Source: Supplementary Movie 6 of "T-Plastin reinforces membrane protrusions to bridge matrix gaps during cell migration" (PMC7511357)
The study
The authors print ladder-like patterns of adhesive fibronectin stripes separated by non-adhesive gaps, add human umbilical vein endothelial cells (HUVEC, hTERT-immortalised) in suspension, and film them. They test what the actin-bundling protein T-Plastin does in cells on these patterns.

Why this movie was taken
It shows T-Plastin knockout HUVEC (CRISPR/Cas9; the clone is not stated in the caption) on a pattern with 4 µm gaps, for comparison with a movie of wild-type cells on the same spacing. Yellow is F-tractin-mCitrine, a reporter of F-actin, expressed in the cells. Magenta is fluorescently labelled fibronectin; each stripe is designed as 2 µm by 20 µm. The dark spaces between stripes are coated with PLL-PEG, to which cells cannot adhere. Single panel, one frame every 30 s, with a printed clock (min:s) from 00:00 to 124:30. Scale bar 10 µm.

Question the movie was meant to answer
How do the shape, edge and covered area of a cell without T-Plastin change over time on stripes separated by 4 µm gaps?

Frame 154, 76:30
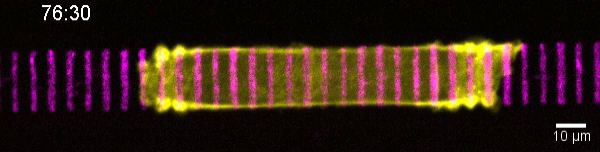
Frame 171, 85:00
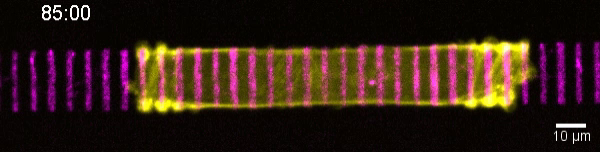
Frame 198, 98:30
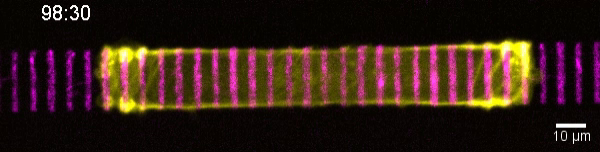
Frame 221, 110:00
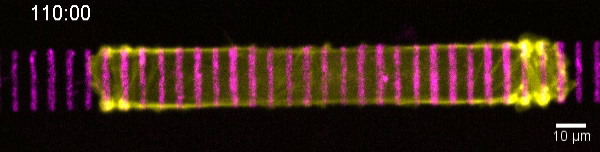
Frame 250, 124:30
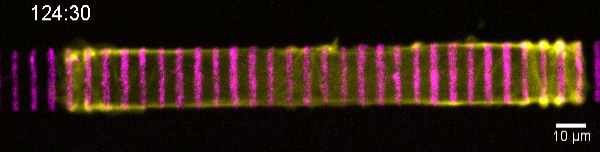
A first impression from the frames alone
An F-actin-rich lobe appears to travel along the non-adhesive side of the cell. Seen: a small bright F-tractin lobe sits on one long side at 113:30. A similar lobe lies further along the same side at 117:00 and further again at 120:30, moving roughly 11-12 µm in 7 min at a similar pace in both steps (about 1.5-2 µm/min). It is absent at 124:30, when a spike stands on the opposite side. The notes describe side lobes only as coming and going. Inference: a laterally propagating protrusion or actin wave could run along the tensed side bundle where no fibronectin can anchor it. Lateral edge waves are known in other spreading cells. Unrelated blebs or a cell-attached fragment being carried along would look similar in sampled frames.

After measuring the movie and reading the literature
Protrusions travel sideways along the cell's free edge
In one T-Plastin knockout cell, one actin-rich lobe really does move about 13 µm along the cell's side margin; the one wild-type cell filmed on the same 4 µm gaps shows larger, repeated waves of this kind, which were known before in spreading cells.

What could not be tested comes first. There is one cell per condition, and no inhibitor or membrane marker at these margins, so neither the cause of the motion nor an effect of gap size or T-Plastin can be established here.

The first reader saw an F-actin-rich lobe at three successive places along the side of a T-Plastin knockout cell and asked whether it travelled. It did. The lobe is present in every frame from 223 to 248 and forms one connected object moving from 325 to 365 px, about 13 µm in 12.5 min. Stage drift is about half a pixel. The pace is uneven: it dwells near 325-328 px, dims, dwells near 335-345, jumps about 6 µm in 1.5 min, and fades near 362-367. Two of three dwells lie on stripe ends, so strict hopping is not shown. The lobe changes shape and opens into a fold over the cell, as a ruffle would. It is a single travelling event among 20 lower-margin episodes, most of which stay in place; my statistical tests did not bear on it, so the case rests on frame-to-frame continuity.

The one wild-type cell on the same spacing (Movie 1) shows the behaviour strongly. Broad lamellipodia run along both sides. Twenty of 24 well-fitted arms go from mid-cell to a tip, at 1.6-8 µm/min. Long components exceed a time-shuffled null in 7 of 8 tests at P of 0.05 or less, the eighth being 0.07; in a window of similar stage all four tests pass. The knockout gave none, or one at a lenient threshold.

The wild-type cell on 8 µm gaps differs: its lobes are concentrated at stripe ends (1.7-2.0 fold over mid-gap, against 1.13-1.14 on 4 µm gaps) and long components do not exceed the null (P 0.24-0.76). Yet some local diagonals and weak above-null correlations remain, and the cell is short. That spacing decides between travelling and standing protrusions is a hypothesis, which I put at one in four.

In the parts I read, the paper does not describe lateral waves. Its 'wave of F-actin polymerization' is forward expansion, Fig. S4f stops at 15 min of spreading, Fig. 5 measures area and stripes, and the Fig. 4 kymograph concerns T-Plastin and protrusion. Laterally travelling protrusions are long known in spreading cells. This is a new case of a known kind: real, unremarked, and worth counting in the authors' other ladder-pattern cells.

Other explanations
1. Unrelated lobes or blebs firing in sequence (about 10%). For: dimming at 230 and 240; many stationary lobes. Against: connection in every frame and drift within dwells. No statistical test of the single KO event succeeded: the narrow-peak null was uninformative and the chain test was moot.
2. Circular dorsal ruffle or macropinocytic fold crossing the margin (about 10%; may be the same structure). For: inward ring at 233-238. Against: the persistent part is at the edge.
3. Sliding debris or fragment (about 3%). Against: shape changes frame to frame, spreads over the cell, fades in place; no fibronectin-channel object follows it.
4. Advection with spreading (about 2%). Against: stationary lobes at about 325 px (frames 181-193) in the same mid-cell.
5. Stage drift or compression (<1%): about 0.5 px against 40 px.

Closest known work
PMC3914813 (opened by keyword; Formation of Transient Lamellipodia, 2014): says a variety of spreading cells exhibit lateral waves travelling around their circumference (citing Doebereiner 2006, not opened), and bulges travelling laterally along the leading edge (citing Machacek & Danuser 2006, not opened). Same: laterally travelling edge protrusions. Left as new: their occurrence in HUVEC along the free sides of a ladder pattern, seen in 2 cells (1 WT strong, 1 KO single event).
Seen only as search abstracts, not opened: PMC7380942 (propagating Rac/Rho waves, different readout); PMC3305346 (curvature waves in Dictyostelium, about 35 µm/min without surface contact); PMC3206032 (ventral adhesive actin waves needing integrin engagement).
PMC7511357 (source, opened in part): does not report it in what I read.

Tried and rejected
- Narrow-peak tracker with block-roll null: fragments broad WT waves and shows no excess there, so it failed its positive control.
- Chain test: moot, the lobe segments as one episode.
- Component list of a check: x labels lack the window offset and the KO rows include advancing tips; replaced by checks.
- Movie 5 edge map: uninterpretable.
- First run of the stripe-block null gave no output; a lighter version ran.
- Equal pace: rejected (1.2 then 2.2 µm/min). Strict stripe-end hopping: not shown (2 of 3 dwells on stripes).
- My first wording 'almost all outward' narrowed to 20 of 24 arms.
- WT 8 µm correlation at 10 µm 'about 0.1': unsmoothed data only (0.07-0.11); with time smoothing 0.09-0.33.

